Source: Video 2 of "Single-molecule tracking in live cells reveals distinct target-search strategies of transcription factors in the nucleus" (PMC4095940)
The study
The authors image individual proteins in the nuclei of living human U2OS (osteosarcoma) cells to measure how different nuclear proteins move. Each protein is fused to Dendra2, a photoconvertible fluorescent protein; weak 405 nm pulses convert a few molecules at a time, and these are imaged under continuous 561 nm excitation.

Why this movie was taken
It is an example recording of one histone H2B-Dendra2 molecule, one of the proteins used to validate the method. Left panel: raw camera image in greyscale, where bright pixels may be signal from the converted molecule or background noise. Right panel: the trace (green line) reconstructed by the localization and tracking software, on black. The view is a 2D projection of 3D motion. Exposure 10 ms plus 0.5 ms dead time, so 10.5 ms per frame; the 70 frames run from 0.0 to 724.5 ms on the printed clock. Scale bar 1 µm. Localization accuracy is about 70 nm.

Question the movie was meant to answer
How does a single H2B molecule move in the nucleus over the time it can be followed?

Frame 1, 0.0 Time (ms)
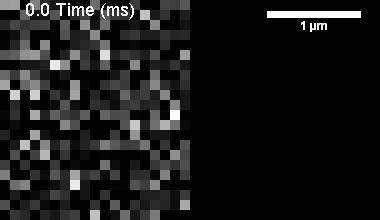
Histone H2B is a core protein of the nucleosome: two H2A-H2B dimers join an H3-H4 tetramer, and about 147 base pairs of DNA wrap around the assembled octamer. In living cells most H2B stays in chromatin for hours, so an incorporated copy can move only as its stretch of the fibre moves, jostled by thermal forces and held back by neighbouring DNA. A smaller pool, newly made or between nucleosomes and usually escorted by chaperones or importins, can diffuse through the nucleoplasm. At an assumed 5 µm²/s it would typically travel from the middle of this roughly 2 µm patch of a U2OS nucleus to its edge in about 50 ms. Step size at 10.5 ms intervals should therefore tell the two states apart, provided the steps exceed the roughly 70 nm localization error.

At the start, no H2B molecule can be identified. A converted Dendra2 should light a compact cluster a few pixels wide, whereas the bright pixels here are scattered, mostly single or paired, as expected from noise, and the software has drawn no trace. The nucleus is presumably full of H2B, but its unconverted Dendra2 is essentially invisible under 561 nm excitation. The tracked copy is probably not yet converted, though it could be dark or out of focus.

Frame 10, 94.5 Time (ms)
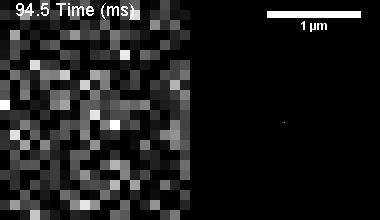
No H2B molecule is emitting detectably yet. Through 84.0 ms no copy stays visible: bright pixels change place between exposures, and small groups such as the one at 42.0 ms do not persist, as expected from noise. At 94.5 ms a faint point appears on the trace side, the software's first localization; a line needs at least two positions. The raw image at the matching place is no brighter than noise allows. The trace in this recording, as in companion movies, is drawn ahead of the raw image, here by one exposure, so the point does not show that a molecule is already lit.

When a copy does appear, the likeliest cause will be photoconversion. In Kaede-type proteins such as Dendra2, short-wavelength light is known to cut the protein backbone beside the chromophore, extending its conjugated system so that it absorbs and emits at longer wavelengths (PMC5578180). A copy leaving a dark state or drifting into focus would look the same. Whether an H2B is in a nucleosome or free depends on its steps.

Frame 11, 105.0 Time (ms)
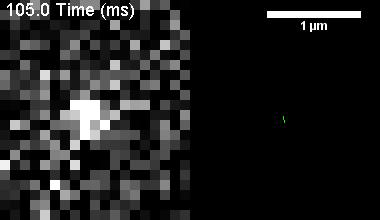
A single H2B molecule is now almost certainly emitting, and the first step drawn for it is short, as expected for a copy held in chromatin. A compact bright cluster three to four pixels across (about 0.3-0.4 µm), roughly the blur of one fluorophore, stands well above the noise. Because the trace runs one exposure ahead, the point drawn at 94.5 ms belongs to this spot. The jump from background to full brightness between two exposures fits Dendra2 photoconversion or exit from a dark state better than slow drift into focus.

The line spans only about 65-80 nm, no more than the localization error, so real displacement cannot be separated from measurement scatter. A freely diffusing protein at an assumed 5 µm²/s would typically move nearly 0.5 µm in 10.5 ms and smear during the exposure. Nucleosomal H2B is therefore favoured, but one step cannot settle it.

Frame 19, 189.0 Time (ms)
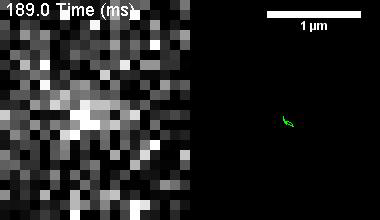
The H2B molecule stays put, as expected if it is built into a nucleosome and moves only with its stretch of chromatin. Over 84 ms its blurred spot shifts by only about a pixel, and the whole track fits within roughly 0.15 µm. At the assumed 5 µm²/s, a free copy would typically have travelled about 1.3 µm, so free diffusion is now very unlikely. Slow diffusion in a large complex is harder to exclude.

The track barely grows until 147.0 ms, extends by about 0.1 µm at 157.5 ms, then doubles back into a narrow loop. A thermally jostled fibre pulled back by its polymer connections and neighbours could do this, but so could localization error, which alone can produce apparent steps of about 100 nm and reversals. The excursion is therefore not clear evidence of chromatin movement. The spot looks more ragged at 189.0 ms, but its summed light is within the usual range, so photon noise explains it; Dendra2 has not bleached.

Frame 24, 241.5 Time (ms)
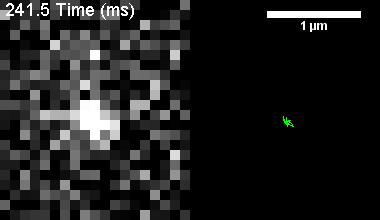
The H2B molecule remains confined to the same small patch, strengthening the case that it is locked into a nucleosome. Over another 52.5 ms the track gains short, back-and-forth steps, which fold over the existing path into a compact tangle still only about 0.15 µm across. It has now emitted for about 137 ms without net drift. A large complex diffusing freely at even 0.5 µm²/s would typically have moved about 0.5 µm in that time, so that alternative is weaker too, though very slow diffusion remains possible.

The reversals are what a tethered chromatin segment would show under thermal agitation. However, a motionless molecule read about ten times with 70 nm error per axis would usually spread over some 0.25 µm, so the tangle is, if anything, tighter than that error predicts. Localization in these bright exposures is probably better than 70 nm, and the fibre's own movement remains unresolved.

The spot stays bright through 241.5 ms with only exposure-to-exposure fluctuation, so the same Dendra2 is probably still emitting.

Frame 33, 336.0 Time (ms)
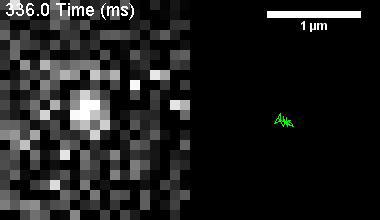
The H2B molecule remains held in chromatin, but its visited area now widens to one side, the best hint so far that the underlying fibre itself is shifting. From 283.5 ms the track reaches beyond its earlier tangle, and by 336.0 ms it spans roughly 0.22 µm along its longest direction. From 294.0 ms the blurred spot is centred on average about 0.05 µm to the same side of its earlier place. Even slow free diffusion at 0.5 µm²/s would typically have carried it about 0.7 µm since it appeared, so a nucleosomal copy still fits best.

Thermal motion can move a chromatin segment by tens of nanometres, up to about 100 nm, in this time: the movement law fitted to H2B in HeLa nuclei gives about 0.1 µm after 0.23 s (PMC5072619). Several later positions on the same side would suit such a shift better than independent errors would. However, the spot is ragged in several of these exposures, and fewer photons worsen localization, so the widening is not proof. The spot at 336.0 ms is compact, and the Dendra2 has not bleached.

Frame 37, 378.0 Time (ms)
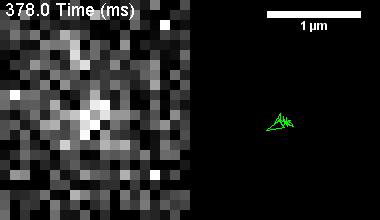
The H2B molecule still behaves as a copy anchored in chromatin: it makes one apparent excursion and is back in its old territory an exposure later. The track jumps about 0.19 µm beyond the tangle at 346.5 ms and returns by 357.0 ms, stretching its span to nearly 0.3 µm, then barely changes.

A nucleosome on a tethered fibre normally moves only tens of nanometres in 10.5 ms, so localization error is the likelier cause. Two independent 70 nm errors per axis give a step this long about once in six. Because the trace runs one exposure ahead, the excursion belongs to the raw spot at 357.0 ms, which is ragged and stretched to the same side, while its fitted centre moves by less than 0.1 µm. Release, free diffusion and rebinding at the same place is improbable. The return also weakens the earlier hint of a sustained fibre shift.

The Dendra2, dimmer than before since 346.5 ms, is still emitting at 378.0 ms.

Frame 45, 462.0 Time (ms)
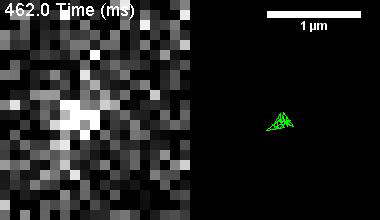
The H2B molecule remains anchored, and its explored area did not grow over these 84 ms: the track crosses back and forth inside its existing outline, filling it in while the span stays near 0.3 µm. Since it appeared, spots one exposure apart have differed by about 0.065 µm and spots 125 ms apart by only about 0.07 µm. That near-absence of growth with time is the clearest sign of confinement so far. After more than 350 ms a free complex at 0.5 µm²/s would typically have moved about 0.85 µm. Even at 0.05 µm²/s it would have covered nearly 0.3 µm, so any unrestrained diffusion must be very slow. Incorporation into a nucleosome on a tethered fibre explains this best.

About 35 readings of a motionless molecule, with 70 nm error per axis, would also spread over roughly 0.3 µm, so the chromatin's own jostling is still unresolved. At 462.0 ms the spot is centred about a pixel toward the earlier excursion, but one exposure cannot establish a fibre shift.

Dendra2 emission averages roughly a quarter below its earlier level from 346.5 to 441.0 ms, then recovers by 451.5 ms. The blur does not widen in the dim spell, so a change in the fluorophore's output is likelier than a focal excursion.

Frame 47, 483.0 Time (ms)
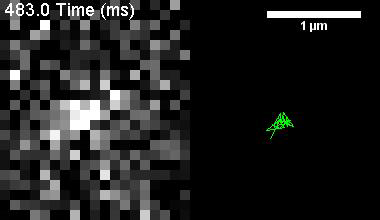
The H2B molecule most likely remains anchored in chromatin, although the track makes a new apparent excursion. After no visible growth at 472.5 ms, one line leaves the tangle at 483.0 ms and ends about 0.1 µm outside its former outline, in a direction not reached before. The longest span is still only about 0.3 µm after nearly 380 ms, so this gives no sign of release into the nucleoplasm.

The spot itself has been centred roughly 0.1 µm toward that side, on average, since 451.5 ms. The fibre may have swung, but faint light has also lain about 0.5 µm away on the same side since 462.0 ms, brighter than the background at the mirrored place. A second, weak emitter there could drag the fit toward itself. Because the trace runs one exposure ahead, the new point cannot be compared with the present spot. A return would suit error or a tethered fibre; persistence would favour a real shift or a neighbour.

Dendra2 emission is ragged at 472.5 ms but strong again at 483.0 ms, so the fluorophore has not bleached.

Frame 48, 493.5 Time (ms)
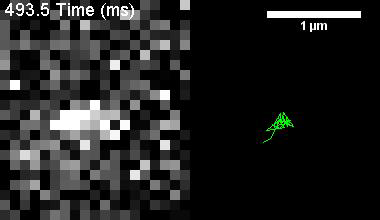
The H2B track moves further from its old site, but whether its chromatin segment moves with it is open. Instead of returning, the track adds a second outward step of about 0.09 µm in roughly the same direction, ending about 0.3 µm from the middle of the old tangle and widening the longest span to nearly 0.4 µm. The raw spot is elongated, and its fitted centre lies about 0.1 µm from the original site on that side, much as in the four exposures before. That is far less than the track's displacement; since the trace runs one exposure ahead, this spot matches the point drawn at 483.0 ms.

Two steps the same way make independent localization errors less likely. A tethered fibre swinging, or nearby chromatin rearranging, would be a real cause. However, faint light about 0.5 µm off on the same side has now persisted for four exposures, so a second labelled H2B may be pulling the fit. The steps remain well below the nearly 0.5 µm typical of free H2B, so release is not indicated, although slow movement of a detached complex cannot be excluded.

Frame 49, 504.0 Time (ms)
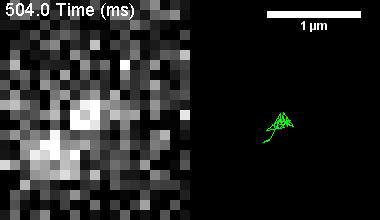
The tracked H2B most likely never left its chromatin site; a second Dendra2-labelled H2B has probably lit up beside it and pulled the track sideways. The raw image now holds two emitting patches about 0.55 µm apart: a compact one at the usual place, and a broader, patchier one on the side toward which the track had moved, where faint light had lain since 462.0 ms. The second copy may have just been photoconverted or brightened, and its spread suggests that it is out of focus or moving.

The track now steps back by about 0.07 µm, nearly retracing its last segment. Its outermost point, drawn one exposure early, belongs to this image and falls midway between the two patches, exactly where a single fit blending both emitters would put it. Chromatin movement is therefore not needed to explain the excursion.

One molecule hopping during the exposure could also split its light this way, but the compact patch at the old site makes that less likely.

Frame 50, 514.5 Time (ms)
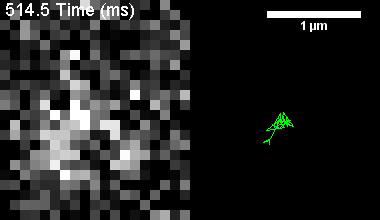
The tracked H2B probably still sits at its original chromatin site, while a neighbouring Dendra2-labelled H2B keeps emitting beside it. A bright core persists near the usual place. The second patch is also still there, but it is fainter and now merges with the core. Its persistence over two exposures makes a noise fluctuation unlikely. Its broad, patchy shape suggests a copy that is out of focus or moving, while its centre shifts only about 0.1 µm, less than free diffusion would usually give.

The track adds a step of about 0.05 µm and stays outside the tangle, between the two emitting areas, as a blended fit would. This persistence would also suit a real fibre displacement, but the core near the old site argues against it. The two explanations cannot be separated from the track alone.

A third weak cluster, about 0.6 µm from the core, could be another fluorophore or noise; one exposure cannot tell.

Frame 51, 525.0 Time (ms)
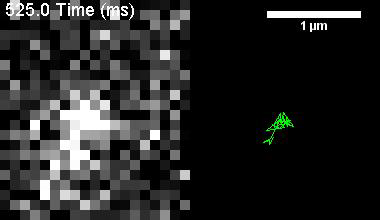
The tracked H2B most likely still sits at its original chromatin site, and the two-emitter explanation gains support. A large, saturated spot is back over the old tangle, so the dimmer core at 514.5 ms was reversible. Meanwhile a second patch 0.4-0.5 µm away emits for a third exposure, now joined to the core by a bright bridge. One nucleosomal copy would have to swing repeatedly between both places within 10 ms to light them together, so a neighbouring Dendra2-labelled H2B remains likelier.

That second patch is centred only about 0.1 µm from its place at 514.5 ms, no more than error allows for so ragged an outline. The neighbour thus gives no sign of diffusing away and may itself be held in chromatin.

The track steps about 0.07 µm back toward the tangle but stays outside it, between the two emitting areas, as a blended fit would. Its place there therefore does not show that the fibre has moved. The weak third cluster is gone, so it was noise or a brief emitter.

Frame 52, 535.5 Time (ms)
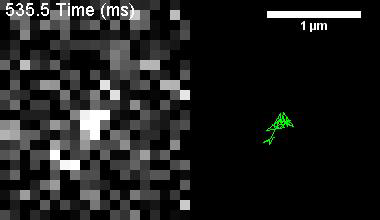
The tracked H2B most likely remains anchored at its original chromatin site, and the raw image shows this more clearly than the track. A compact bright spot, two to three pixels across, again coincides with the old tangle, and the bridge toward the neighbour is gone. Had the fibre really carried this nucleosome to the track's outlying end, about 0.25 µm away, the spot should be centred there. A blended fit pulled by a second emitter therefore explains the displacement better, although a swing out and back cannot be excluded.

The suspected neighbouring H2B is reduced to a few bright pixels about 0.5 µm from the core, still at its earlier place. Its Dendra2 may be blinking, bleaching or leaving focus, or photon noise may account for the dip. It has stayed within about 0.15 µm of one place since 504.0 ms, as a second chromatin-bound copy would.

The track adds only a step of about 0.02 µm, too small to see easily, and the continuing spot shows that an emitter at the original site has not bleached.

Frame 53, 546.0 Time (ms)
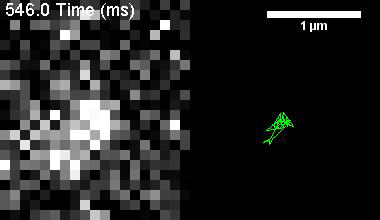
The tracked H2B is most likely still anchored at its original chromatin site: the track has now rejoined its old tangle in one step of roughly 0.15 µm. A tethered fibre swinging back could produce a return, but so could a fit that is again dominated by the original emitter. The second is likelier, because the raw spot is bright and large over the old site and did not make this jump; it was already there at 535.5 ms.

The suspected neighbouring H2B has brightened again, about 0.5 µm away at nearly the same place as before, with diffuse light between it and the core. Its dimming was thus probably photon noise, a blink or a focal change rather than bleaching. Dendra2's slow dark state lasts on average about 85 ms in fixed cells (PMC4051587), so a dip of one exposure would be a short blink. Since the trace runs one exposure ahead, the point for this image is the one drawn at 535.5 ms, still outside the tangle. It lies between the two emitters and nearer the brighter one, as a blended fit should.

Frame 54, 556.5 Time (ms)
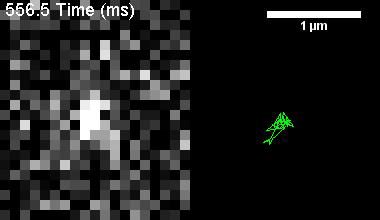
The tracked H2B most likely remains anchored in its original chromatin, now as the only clear emitter. Its compact bright core stays over the old tangle, shifted by less than a pixel from 546.0 ms, while the suspected neighbour has faded to isolated pixels near the noise level. The return to the tangle drawn at 546.0 ms, one exposure early, belongs to this image: the track comes home just when the second emitter stops contributing. If one nucleosome had been swinging between the two places, it would now have had to settle exactly at its starting site. A stationary copy beside a second Dendra2-labelled H2B that has blinked, bleached or left focus is simpler, although the neighbour was always ragged and its identity is unproven.

The track does not visibly change, so any new position lies within its existing lines. About 450 ms after it appeared, the H2B still shows no lasting displacement, as expected for a histone held in a nucleosome on a tethered fibre. The core is slightly elongated, but photon noise is enough to explain that.

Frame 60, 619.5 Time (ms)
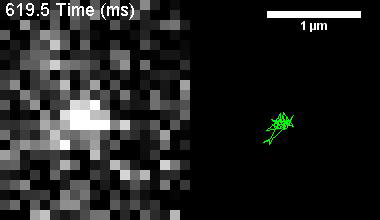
The H2B molecule still behaves as a nucleosomal copy held in chromatin, and with one clear emitter its track returns to reversing steps around the old site. Over these 63 ms its spot stays within about a pixel of that site, while new lines mostly fill the original tangle. Extensions at 577.5 and 609.0 ms, on opposite sides, use steps of about 0.15 µm, within reach of localization error, and show no drift.

No step revisits the outlying end reached around 483-525 ms, and the suspected neighbour does not reappear as a distinct patch. Averaged over these exposures, however, its place stays somewhat brighter than the mirrored place, so that copy may still emit weakly or out of focus. This supports the view that a second emitter pulled the fit sideways, although a brief, unrepeated swing of the fibre remains possible.

Now about 515 ms after it appeared, a complex diffusing freely at 0.5 µm²/s would typically have moved about 1 µm, so anchoring is firmer. The spot is ragged at 588.0 and 598.5 ms but large and bright at 609.0 and 619.5 ms, so its Dendra2 has not bleached.

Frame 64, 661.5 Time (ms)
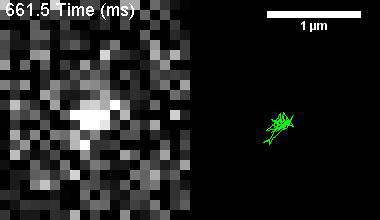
The H2B molecule stays at its chromatin site, with no lasting displacement over these 42 ms. The new track lines fall almost entirely inside the existing tangle, making it denser without widening it. The spot's centre shifts by about half a pixel at 640.5 ms and is back by 651.0 ms, a change that localization error or slight jostling of the fibre could equally produce.

The molecule's persistence also says a little about depth, which the 2D track cannot show. It has now been followed for about 557 ms, and a complex diffusing freely at 0.5 µm²/s would typically have moved about 0.75 µm along the optical axis, enough to blur the spot. The emitter is instead still compact and bright at 661.5 ms, which suits a nucleosome tethered in all three dimensions by its DNA. This is weak support, because a slowly diffusing c-Myc molecule in a companion movie also stays visible for more than a second while wandering sideways. The spot is stretched at 630.0 ms toward the suspected neighbour's side, but too weakly and briefly to show that copy's return. The tracked Dendra2 has not bleached.

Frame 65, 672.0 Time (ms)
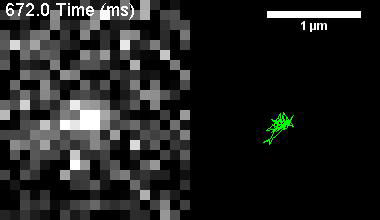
The H2B molecule shows no detectable movement over this 10.5 ms step, as expected for a nucleosomal copy whose chromatin segment typically shifts by less than the roughly 70 nm localization error. The brightest core of its spot occupies the same four pixels as at 661.5 ms, and the track does not visibly change, so any new position lies within the existing tangle. One quiet step adds little by itself, but it extends the observation to about 567 ms after the molecule appeared with no sign of release.

The spot has fewer saturated pixels than before, probably through photon noise, a brief blink or a slight focal shift; its Dendra2 is still emitting. A few bright pixels about 0.5 µm away lie broadly on the suspected neighbour's side, but they are too few, and too similar to the surrounding noise, to show that this second copy has returned.

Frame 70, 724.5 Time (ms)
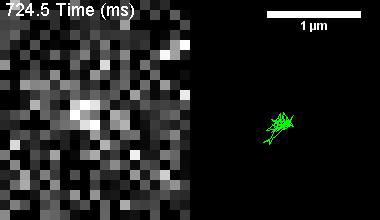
The H2B molecule ends the recording where it began, as expected for a histone locked into a nucleosome. Over these last 52.5 ms its spot dims at 682.5 ms, is large and saturated at 693.0 ms, stretches at 703.5 ms and weakens again, yet stays within about a pixel (0.1 µm) of the old site. Dendra2 is still emitting at 724.5 ms, so about 620 ms is only a minimum for how long this copy stays bound. Light at the suspected neighbour's place is back at background in the last three exposures.

The track adds a few short lines inside its tangle up to 703.5 ms and none afterwards. As the trace runs one exposure ahead, its last point belongs to the spot at 714.0 ms, so only the weak final spot was left unlocalized.

Overall, free diffusion at 0.5 µm²/s would typically have carried H2B about 1.1 µm, against a main tangle of roughly 0.3 µm. The molecule is therefore confined, most likely by its chromatin fibre, but the fibre's own jostling remains hidden within the localization error.

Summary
Histone H2B wraps DNA into nucleosomes, so an incorporated copy moves only as far as its chromatin fibre allows. No H2B was identifiable until a compact spot appeared at 105.0 ms, probably because Dendra2 had been photoconverted. The trace is drawn one exposure ahead of the raw image, so its first point at 94.5 ms belongs to that spot. The molecule then made short, reversing apparent steps; by 462.0 ms its track had filled a patch roughly 0.3 µm across.

Between 483.0 and 535.5 ms the track lay outside this patch, stretching its span to nearly 0.4 µm. Faint light lay beside the site from 462.0 ms, and from 504.0 ms the raw image showed two emitting areas about 0.5 µm apart, one at the original site. The track's outermost point falls midway between them, so a second labelled H2B probably pulled the fit sideways. A real swing of the fibre remains possible. The track rejoined its tangle at 546.0 ms, a point that belongs to the 556.5 ms image, in which the neighbour had faded. The original spot fluctuated in brightness but was still emitting at its old site at 724.5 ms, about 620 ms after appearing.

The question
The movie answers the question partly. It clearly shows confinement: this H2B stays in a patch of about 0.3 µm, whereas free diffusion at an assumed 0.5 µm²/s would typically carry it about 1.1 µm in 620 ms. Up to 462.0 ms its spots differ by about 0.065 µm after 10.5 ms and by only about 0.07 µm after 126 ms. A slowly diffusing c-Myc molecule in a companion movie, measured in a similar way, goes from about 0.13 to 0.3 µm. The frames at 105.0-441.0 ms and 556.5-724.5 ms show the confinement best. Incorporation into chromatin is the likeliest cause, although the movie does not show binding directly. The finer motion is unresolved, because localization error alone could produce much of the tangle. The excursion at 483.0-535.5 ms is ambiguous. One molecule also cannot reveal what fraction of H2B is free, or how long H2B stays bound.

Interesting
1. A second emitting area about 0.5 µm away is faint from 462.0 ms and distinct from 504.0 to 546.0 ms; averaged exposures suggest weak light there until about 690 ms. While distinct it keeps nearly one place, so it could be another chromatin-bound H2B, perhaps out of focus. I am fairly confident that it is a separate molecule. Sparser conversion, two-emitter fitting and two-colour labelling would test this, and could show whether neighbouring nucleosomes move together.

2. The spot averages roughly a quarter dimmer from 346.5 to 441.0 ms and then recovers, without widening, and it flickers briefly elsewhere, for example at 682.5-693.0 ms. A change in Dendra2's output is likelier than a focal excursion, but the display clips bright pixels. Three-dimensional tracking, compared with immobilized Dendra2, would separate these causes.

3. The spot and track sit about 0.05 µm to one side around 294-357 ms, which might reflect brief local chromatin movement. H2B in HeLa nuclei is expected to move up to about 0.1 µm in such times (PMC5072619). My confidence is low, because the interval was picked after seeing it and error could explain it. Many H2B tracks in live and fixed cells, with and without ATP depletion, would show whether such movement exceeds error and needs energy.

